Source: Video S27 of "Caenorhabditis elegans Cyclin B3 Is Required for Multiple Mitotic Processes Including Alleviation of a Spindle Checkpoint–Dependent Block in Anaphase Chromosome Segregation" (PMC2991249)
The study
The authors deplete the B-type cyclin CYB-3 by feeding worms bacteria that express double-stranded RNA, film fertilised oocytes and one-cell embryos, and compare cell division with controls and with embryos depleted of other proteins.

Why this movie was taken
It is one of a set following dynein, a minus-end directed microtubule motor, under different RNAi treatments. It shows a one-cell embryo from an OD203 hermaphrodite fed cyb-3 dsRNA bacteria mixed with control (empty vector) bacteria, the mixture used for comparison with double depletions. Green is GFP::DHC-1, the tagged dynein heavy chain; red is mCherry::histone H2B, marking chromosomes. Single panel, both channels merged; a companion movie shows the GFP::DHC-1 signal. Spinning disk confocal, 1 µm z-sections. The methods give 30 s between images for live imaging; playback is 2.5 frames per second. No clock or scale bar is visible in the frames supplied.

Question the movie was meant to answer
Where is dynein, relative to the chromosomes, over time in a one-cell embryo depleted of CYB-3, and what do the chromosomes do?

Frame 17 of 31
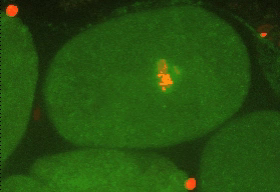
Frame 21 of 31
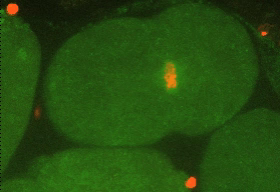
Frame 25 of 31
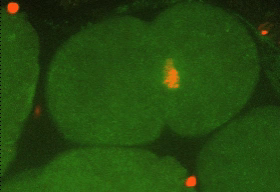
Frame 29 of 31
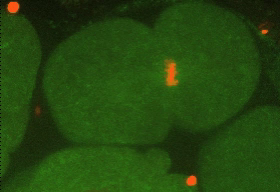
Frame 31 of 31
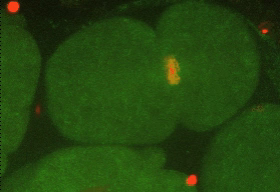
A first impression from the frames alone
The cortex divides while the chromosomes stay at metaphase. Seen: indentations appear at frame 19 and become furrows on both sides by frames 20-22, while histone H2B marks one plate with no sister sets or decondensation through frame 31. Known: furrowing normally follows anaphase and falling CDK-1 activity. Inference: loss of CYB-3 either lets the cortex reach an exit-like state while the checkpoint or cohesion holds sisters together, or removes a direct brake on the furrow. A simple mitotic delay does not predict this.

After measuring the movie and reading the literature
Embryo starts cleaving while its chromosomes stay unsplit
A worm embryo lacking cyclin B3 pinches inward as if dividing while its chromosomes still sit in one unsplit row, which the authors themselves reported in the text of their paper.

What could not be tested comes first. No movie reports cyclin B1, securin, RhoA or CDK-1 activity, and none of those listed shows a metaphase arrest with cyclin B3 intact. The cause is therefore open; only the order of events can be judged.

In a normal worm zygote the chromosomes line up, sisters part at once, and then the cortex pinches. In 3 of 3 embryos depleted of cyclin B3 with the checkpoint intact (this one, S6, S8), the cortex pinches while the chromosomes are still in one plate. Here the upper edge stays at its baseline of 5.3-7.2 px through frame 19, then indents to about 20 px by frames 30-31. The reader's frame 19 rests on the lower edge, judged by eye. The furrow does not finish, so "begins to divide" is the fair wording.

Histone H2B shows a single peak along the spindle in every frame from 15 to 31. The same test finds separating sisters in control S21 and in S10, where the checkpoint protein MDF-1 is also depleted. One S8 frame gave two peaks before the furrow; the images show an uneven plate that does not separate. Splits of 3-5 px cannot be resolved.

In S21 and S10 the sisters part before furrowing, which fits the checkpoint holding them. In the paper the rescue is partial: 5 of 14 fixed double-loss embryos were in anaphase.

The reader offered two causes. A removed brake might give an early furrow, yet 0 of 3 are early: about 10-18 frames after nuclear envelope breakdown, against about 6 in one control. Figure S4 agrees. A brake hidden by slow mitosis is not excluded. An exit-like cortex with checkpoint-held sisters fits better, but remains an inference.

None of this is new. The source paper states that furrow ingression occurred while chromosomes remained condensed and aligned, and that the furrow often "cut" them. Its Discussion proposes uncoupling for centrosomes. Figure 5C, showing this strain and treatment, crops out the cortex, which may be why the event looked unreported. Among other papers opened, the nearest finds that fly cells depleted of cyclin B3 can cleave through unsegregated chromosomes; fission yeast lacking Cdc20 septate across theirs.

What this check adds is a depth curve and rough timing, in single embryos. The remaining question is whether any metaphase arrest in this zygote permits a furrow, or only one lacking cyclin B3. Observation sound; discovery already made.

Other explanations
1. CYB-3 directly brakes the furrow (about 15%). For: a Drosophila paper cites earlier work in which CycB3 negatively regulates furrowing. Against: no furrow is early. By eye it begins about 10-11 frames after nuclear envelope breakdown here, about 13-15 in S6, about 17-18 in S8, against about 6 in control S21, so 0 of 3 are early. Figure S4 agrees: control furrow visible at 4:00-5:00, none at 5:00 in the cyb-3 embryo. A removed brake could still be masked by the slower mitosis, so this is not excluded.
2. Slippage through gradual cyclin B1 loss (about 25%, overlaps the best explanation). Condensed chromosomes and persistent kinetochore dynein (Figure 5C) argue against complete slippage; not tested.
3. Sisters separated out of plane (under 5%). The poles lie in plane in S6 and S8 and the plate stays single; no full z-stack is supplied.
4. Pseudocleavage, drift or squeezing (under 3%). Pseudocleavage is earlier, before or around pronuclear meeting, in S6, S8 and S21; here the indentation deepens on a formed plate. In S10 it lasts past meeting (frame 12), yet is gone before envelope breakdown.

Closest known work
Nearest: PMC2991249 (opened, the source): same treatment, same event, stated in words. Left as new here: only a furrow-depth curve and rough timing from three embryos.
PMC7660922 (passages read): CycB3-depleted Drosophila cells that do not enter anaphase sometimes undergo cytokinesis through unsegregated chromosomes. Same phenotype; different organism, and the embryo metaphase arrest there is checkpoint-independent.
PMC9340479 (passages read): fission yeast without Slp1/Cdc20 septate across condensed unsegregated chromosomes, cyclin B not degraded. Same class, another route.
PMC3411242 (passages read): CYB-3 dosage alters anaphase timing in C. elegans; no furrow or cytokinesis passage returned.
PMC4171520 (passages read): separase in C. elegans; event not reported in passages read.
PMC2754242 (Echard and O'Farrell 2003): not openable; known only through PMC7660922's citation.

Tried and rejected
Whole-embryo convexity: the mask merged with neighbours in the main movie until frame 27, in S8 and in S21; discarded. Lower-edge trace: ran into the neighbour; discarded. Any-angle peak test: two peaks at frames 19 and 27-30, at 60-100 degrees, roughly along the plate rather than the spindle; replaced by the spindle-axis test with positive controls. S8 frame 37 two-peak result: checked in images, an uneven plate before the furrow, not lasting. Premature furrow: tested, not found.

